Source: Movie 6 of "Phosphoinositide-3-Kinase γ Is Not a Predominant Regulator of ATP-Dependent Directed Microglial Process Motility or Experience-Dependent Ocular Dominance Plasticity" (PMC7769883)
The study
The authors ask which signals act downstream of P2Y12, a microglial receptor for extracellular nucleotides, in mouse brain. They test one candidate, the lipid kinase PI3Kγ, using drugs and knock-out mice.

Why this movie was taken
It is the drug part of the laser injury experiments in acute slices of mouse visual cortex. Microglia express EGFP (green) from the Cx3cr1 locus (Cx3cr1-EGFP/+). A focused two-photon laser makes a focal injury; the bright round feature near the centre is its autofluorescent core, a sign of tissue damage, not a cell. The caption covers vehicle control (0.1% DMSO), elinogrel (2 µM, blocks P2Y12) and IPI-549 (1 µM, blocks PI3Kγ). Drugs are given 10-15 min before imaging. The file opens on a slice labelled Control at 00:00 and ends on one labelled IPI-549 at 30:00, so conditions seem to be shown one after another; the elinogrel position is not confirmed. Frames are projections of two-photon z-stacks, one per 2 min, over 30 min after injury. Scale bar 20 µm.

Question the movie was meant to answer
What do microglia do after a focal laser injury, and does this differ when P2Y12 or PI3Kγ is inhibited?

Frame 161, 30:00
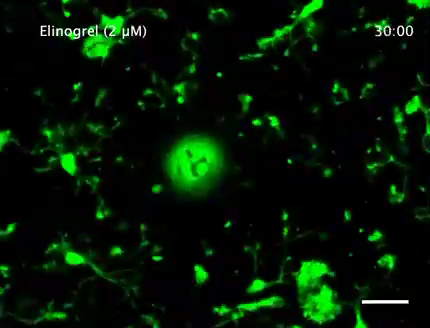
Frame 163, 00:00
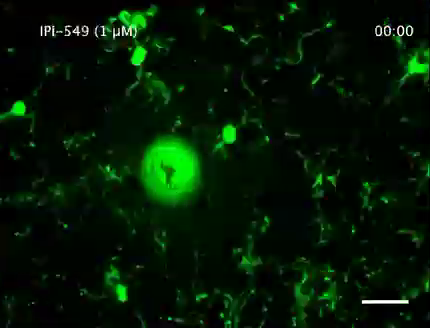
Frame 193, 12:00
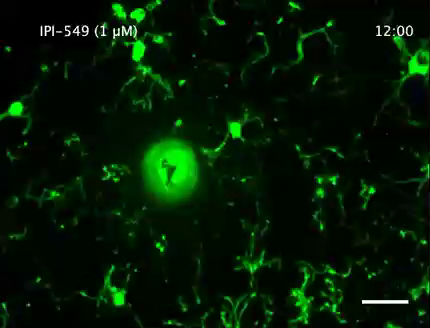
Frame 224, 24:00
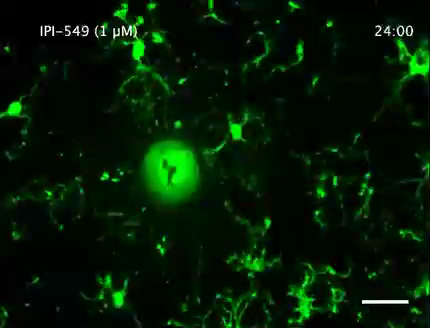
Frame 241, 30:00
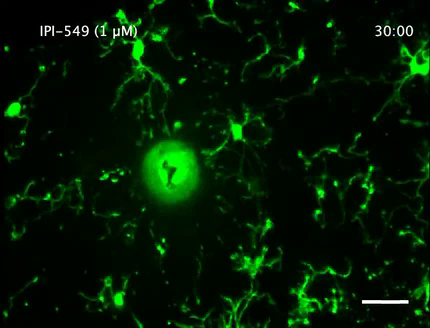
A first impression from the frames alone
Somata are displaced radially outward while the core itself does not enlarge. Seen: in the IPI-549 slice the nearest soma shifts about 3.5 µm away from the core, and the upper, lower and left somata shift about 2-3 µm, each in its own outward direction. A whole-field drift would move all of them the same way. The core stays about the same width. The elinogrel slice shows smaller outward shifts (about 0.5-2.5 µm), and control shifts are 1 µm or less. Inference: tissue between the core and the cells is probably swelling (astrocyte or neuropil edema), and the cells are carried passively. If so, tip-to-core distance underestimates growth in this slice, and the difference between slices is a hidden confound. It is also possible, but only a guess, that inhibited cells fail to limit the swelling.

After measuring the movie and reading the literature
Tissue spreads outward around some laser wounds
After a small laser wound in a brain slice, nearby immune cells can be carried a few micrometres away from the wound as the surrounding tissue deforms, an effect the authors already name and partly set aside.

What could not be tested comes first: no label other than microglia, no raw z-stacks, and one slice per condition. Cause and drug dependence are therefore inference.

What is seen is firm. In the IPI-549 slice, 5 of 5 trackable somata move away from the laser wound, by 4.2 µm for the nearest and 1.7-3.2 µm for the rest, with little sideways motion and a nearly still core. Motion starts at once and slows; about two thirds is done by 10 min. It follows roughly 1/distance, far better than a magnification change, and survives leaving out any one cell. Texture with somata masked out also moves outward, in 32 of 41 separate windows against 26 of 45 in control. The core does not enlarge.

It is neither unique to IPI-549 nor general. Among 7 slice laser fields with at least three usable somata, 2 are clear: IPI-549 and, in Movie 7, the P2Y12 knockout (7 of 7). The PI3Kγ knockout leans that way (3 of 3, under 1 µm on average). Elinogrel somata split 3 of 6, although its texture leans outward. Both controls with enough cells are near zero. Cytochalasin somata go the other way, 4 of 5 inward. None of three in vivo fields is clear. With ATP instead of laser, texture drifts slightly inward. Because elinogrel and wortmannin also block convergence yet barely move somata, a weak microglial response is not enough to produce the shift in these examples; differences between lesions suffice.

The best reading is passive tissue deformation in those two fields. Swelling is the likeliest cause but untested; bulging in depth is possible, since two IPI-549 somata change apparent area strongly. Edema-driven drift of cells in cortical slices is known after oxygen-glucose deprivation, about ten times larger (PMC6305551).

The paper already names the effect: early negative directional velocity 'is an artifact of tissue deformation following the laser injury'. It plots it for every arm (Figs 1K, 5D) and averages velocity over 10-20 min to exclude it. Fig. 5C, the same slice, shows the offset somata. For velocity the confound is thus not hidden. Two small points remain. About a third of the IPI-549 shift comes after 10 min, and no deformation correction of the convergence measure was found in the passages read, so its negative values may partly record tissue carried out of the ring (inference).

Verdict: a real, local observation with a reasonable but untested cause, already named and plotted by the authors; low novelty.

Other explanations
1. Whole-field drift or registration error: opposite sides move oppositely; fitted translation <1 px in IPI-549. <3%.
2. Magnification change: fits ten times worse than 1/distance in IPI-549 and five times worse in P2Y12 KO; core does not grow. <3%.
3. Slice bulging, tilt or depth change seen in projection: not separable without stacks; area changes in two IPI-549 somata leave room. About 15-20% as the main driver, within passive deformation.
4. Active soma migration away from the wound: against it, cells start together, nearest moves most, texture moves too, and the nearest cell extends a process to the core meanwhile. 5%.
5. Drug or genotype sets the size of the deformation: IPI-549 and P2Y12 KO fit; elinogrel somata (3/6 outward) and wortmannin (1/2, <1 µm) do not. One slice each. 8%.
6. Process growth or retraction misread as displacement: cannot explain somata. It does bias texture inward near the core (-0.9 µm control, -1.3 µm PI3Kγ KO).

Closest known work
PMC7769883 (opened, source): same lesion and same outward deformation, named and plotted as negative directional velocity. Left as new: only the size of soma shift in µm and its fall with distance, in two fields.
PMC6305551 (opened, passages): oxygen-glucose deprivation in rat cortical slices moves cells sideways and upward by about 36-42 µm in 30 min and expands slice borders. Same idea of edema carrying cells; global injury, ten times larger.
PMC3008710 (abstract only): astrocyte swelling after photothrombosis in vivo, reduced by a purinergic agonist; other injury, hours-long.
PMC4424843 and PMC6916289 (opened, keyword passages): laser injury with microglia; no outward lesion deformation found.

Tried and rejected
A check (slow texture matching) returned no output; rewritten as a check with a synthetic positive control, then re-counted on non-overlapping windows because the first windows overlapped. The PI3Kγ KO exponent (-5.3; four points in a narrow range) was discarded. Jumping, merging or edge tracks were filtered out; this leaves 2-7 somata per field and only 1 in the Movie 1 control ATP segment. Core-adjacent specks were not used as firm landmarks. Searches in checks showed no paper measuring radial displacement around a laser microlesion; titles and openings only.

